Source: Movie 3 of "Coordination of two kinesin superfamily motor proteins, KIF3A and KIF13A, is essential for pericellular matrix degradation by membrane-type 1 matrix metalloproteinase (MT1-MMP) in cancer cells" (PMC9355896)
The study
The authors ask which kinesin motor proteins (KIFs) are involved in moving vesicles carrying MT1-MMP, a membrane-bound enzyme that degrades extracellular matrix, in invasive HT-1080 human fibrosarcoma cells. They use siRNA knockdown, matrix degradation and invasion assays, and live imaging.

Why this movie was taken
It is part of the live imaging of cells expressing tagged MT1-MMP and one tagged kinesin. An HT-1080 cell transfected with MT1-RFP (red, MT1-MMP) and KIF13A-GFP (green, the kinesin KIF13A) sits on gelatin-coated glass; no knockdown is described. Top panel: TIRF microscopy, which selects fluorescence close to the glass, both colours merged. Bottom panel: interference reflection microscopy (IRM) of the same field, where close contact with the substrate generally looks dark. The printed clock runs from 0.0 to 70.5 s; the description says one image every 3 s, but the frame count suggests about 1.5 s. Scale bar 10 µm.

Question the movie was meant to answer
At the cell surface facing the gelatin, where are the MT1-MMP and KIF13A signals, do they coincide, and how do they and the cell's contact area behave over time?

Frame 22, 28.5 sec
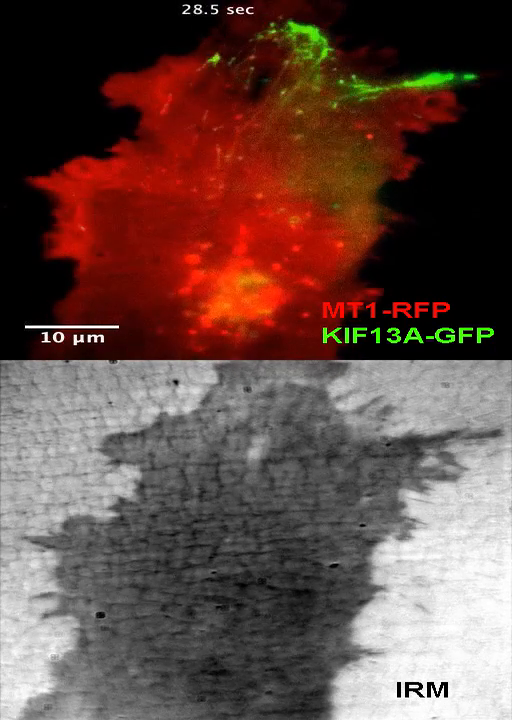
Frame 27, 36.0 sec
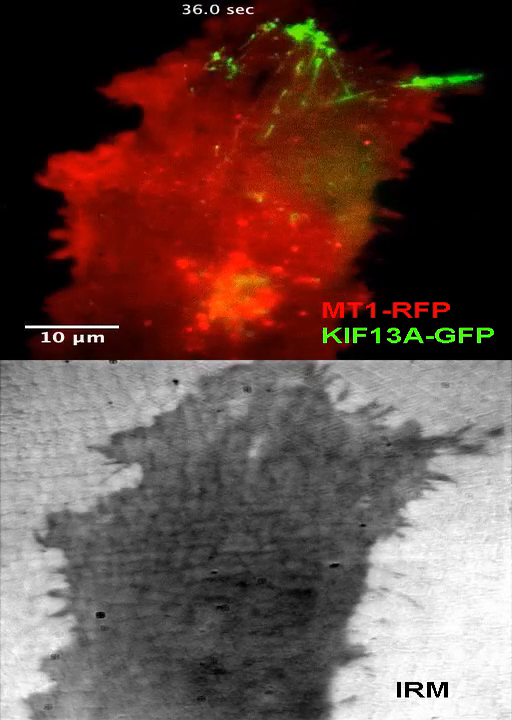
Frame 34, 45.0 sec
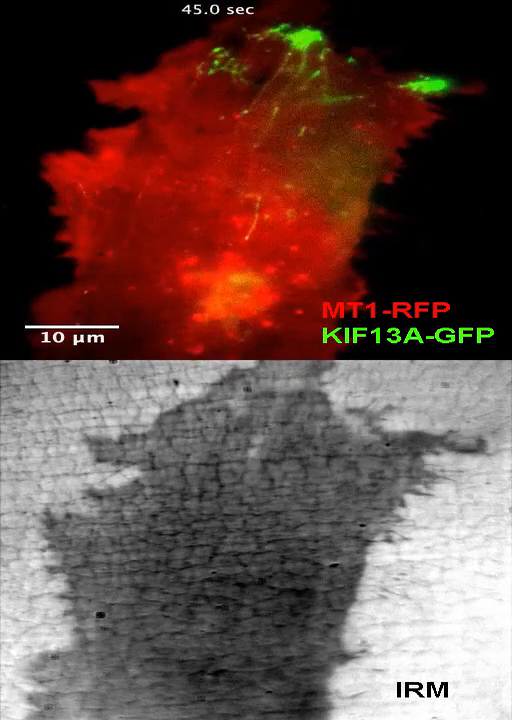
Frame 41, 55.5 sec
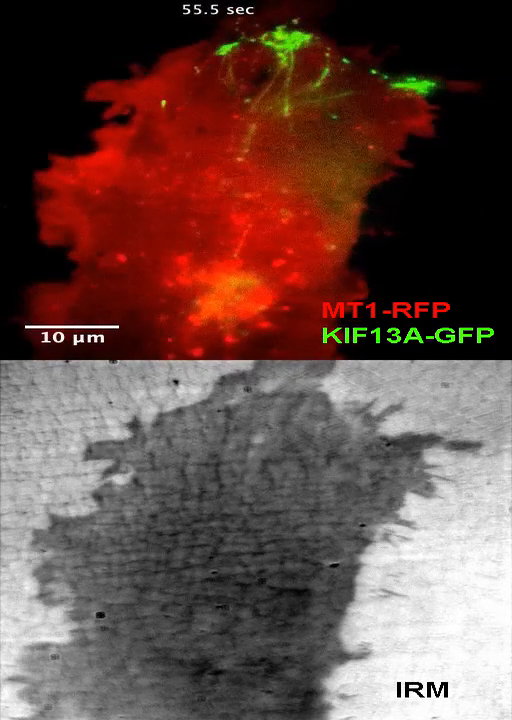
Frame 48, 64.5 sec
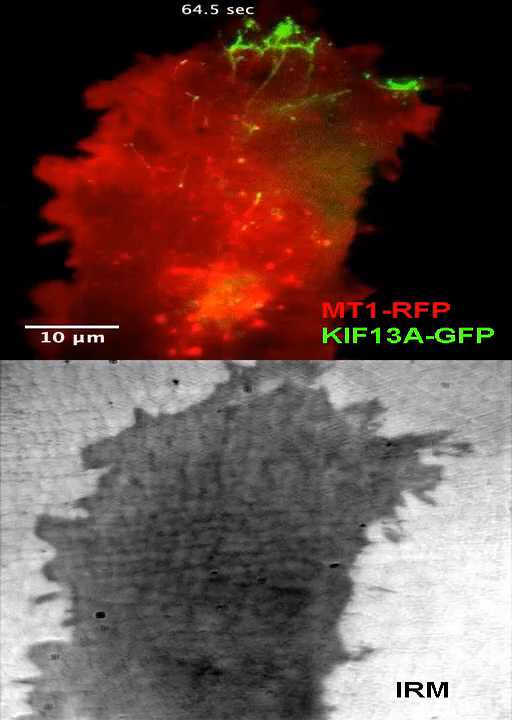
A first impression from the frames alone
An MT1-MMP tubule grows toward the cell centre with a KIF13A-bright tip, then thins and appears to divide. Seen: an elongated patch carrying both proteins sends out a continuous curved line to about 5 µm by 45 s. Its inner tip is KIF13A-bright. The outer part then fades, and a shorter piece keeps the bright tip near the cluster through 55.5 s. Known: KIF13A is a plus-end-directed kinesin-3 linked to recycling tubules. A leading KIF13A tip heading inward is unexpected if microtubules simply radiate from the centre. Inference: KIF13A may pull along an inward-pointing microtubule, or dynein may pull a membrane on which KIF13A is only a passenger. KIF13A could thus tubulate MT1-MMP endosomes in either direction.

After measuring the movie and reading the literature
Enzyme-carrying membrane tube grows inward, motor-bright tip leading
In one cancer cell, one thin tube carrying a matrix-cutting enzyme lengthened several micrometres toward the cell centre behind a tip bright in the motor KIF13A, lost its outer stretch and later drew back; the source paper pictures this event in Fig. 5e without discussing its direction, and which motor pulled is untested.

Which motor pulled this tubule cannot be decided: these data contain no microtubule polarity marker, dynein block, motor-dead KIF13A or endosome marker. What follows rests on one clear tubule in one cell.

MT1-MMP reaches the surface in carriers moved on microtubules, and KIF13A is thought to draw recycling tubules toward plus ends, usually outward. The first reader saw a tubule going the other way, and it is real. A patch bearing both proteins sits outside the central MT1-MMP cluster. From 36 s a bright spot leaves it toward the cluster, trailing a continuous line in green and red. After correcting the vertically squashed movie against Fig. 5e, the tip moves 6.1 um in 9 s and the tubule is about 7 um long at 45 s. Drift is under 0.2 px, and the base stays still while the tip advances. KIF13A is usually enriched at the tip more than MT1-MMP, but not at 43.5 s. From 46.5 s the stretch by the base fades to background in both colours while the base and inner piece remain, suggesting division; local loss from the TIRF layer is not excluded. After about 57 s the inner piece withdraws outward, a sequel the first reader missed.

Several measurements caution against a general claim. Of 6 distinct elongated objects linked over at least 4 frames, only this one extended inward with its inner end brighter. Elsewhere the brighter end sometimes trailed, and outer-bright detections outnumber inner-bright 38 to 25 of 98. A shorter second candidate was seen by eye but missed by that detector. None of 4 other movies showed a clear case, though most were too coarse or short. Green signal roughly doubles during growth, so some material enters from outside the TIRF layer.

I favour dynein pulling a carrier on which KIF13A is passenger or opponent, about 60%; a review proposes such a tug-of-war, and inward tubules along microtubules are published for Rab10 in macrophages. Spot runs go both ways here, 9 inward and 12 outward, by a rough tracker that missed this inward run. KIF13A pulling on an inward-pointing microtubule stays possible.

The paper pictures this event in Fig. 5e, arrows on the inner tip, but calls it only double-positive vesicles at the cell-matrix interface. The supplements add nothing on it. What remains is a description of direction, separation and return in one tubule.

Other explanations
1) KIF13A itself pulls along a microtubule whose plus end points inward (about 20%). For: green tip enrichment usually exceeds red. Against: the enrichment is lost at 43.5 s while the tip keeps advancing. Bright end does not reliably mark the leading end: one linked object moved outward with its inner end brighter in 4 of 7 frames, another shifted inward with its outer end brighter in 5 of 6. Outer-bright elongated detections outnumber inner-bright, 38 to 25 of 98.
2) A pre-existing tubule tilts or sinks into the TIRF layer (about 12%). For: integrated green above threshold rises about 2.2-fold from 36 to 42 s (4834 to 10663), so material or brightness is gained from outside the imaged layer. Against: fixed base and a compact tip advancing step by step. Wide-field imaging, not available, would decide.
3) Separate vesicles or motion blur (about 5%). Against: a continuous line in 6 unique frames, 28-31, 33 and 34.
4) Drift, duplicated frames or compression (under 3%). Against: checks.
Division versus local loss from the TIRF layer: about 65% true scission (inference).
Speed does not decide: 0.34-1.9 um/s exceeds Fig. 5c (about 0.04) but overlaps Fig. 6g (roughly 0.5-0.8 mean), measured with KIF3A co-expressed.

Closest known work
PMC9355896 (source, opened): same event pictured in Fig. 5e; direction and fate not discussed.
PMC9081326 (opened in passages; nearest on mechanism): KIF13A elongates recycling tubules toward plus ends, with a proposed dynein/KIF13A tug-of-war. Same motor and tubules; no inward KIF13A-tipped tubule in the passages read.
PMC8203412 (opened in passages; nearest on geometry): Rab10 tubules extend centripetally along microtubules from premacropinosomes in RAW264 macrophages, and the authors contrast them with outward KIF13A/B-driven tubules. KIF13A was not the subject of the passages read.
PMC8325962 (opened in passages): JIP4 tubules on macropinosomes; cites motor tug-of-war for scission and JIP3/4 in MT1-MMP tubules (Marchesin 2015, not opened).
PMC6280653 (opened in passages): Rab22A, BLOC-1/2 and KIF13A in recycling tubules; direction not scored in passages read.
PMC10662051 (abstract only): dynein plus kinesin-3 vesicles reverse without regulators.
Left as new: one described instance of a KIF13A-tipped MT1-MMP tubule extending inward, separating and returning.

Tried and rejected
Drift and duplicated frames as causes. The uncorrected 5 um length. Run counts as a test of mechanism: they show both directions but assign no motor, and missed this event's inward run. Bright end as a sign of the pulling motor: an object survey did not support it as a rule. KIF13A-siRNA movie not opened: it has no KIF13A-GFP and could not show tip enrichment, though it could have shown whether inward MT1-RFP tubules persist.

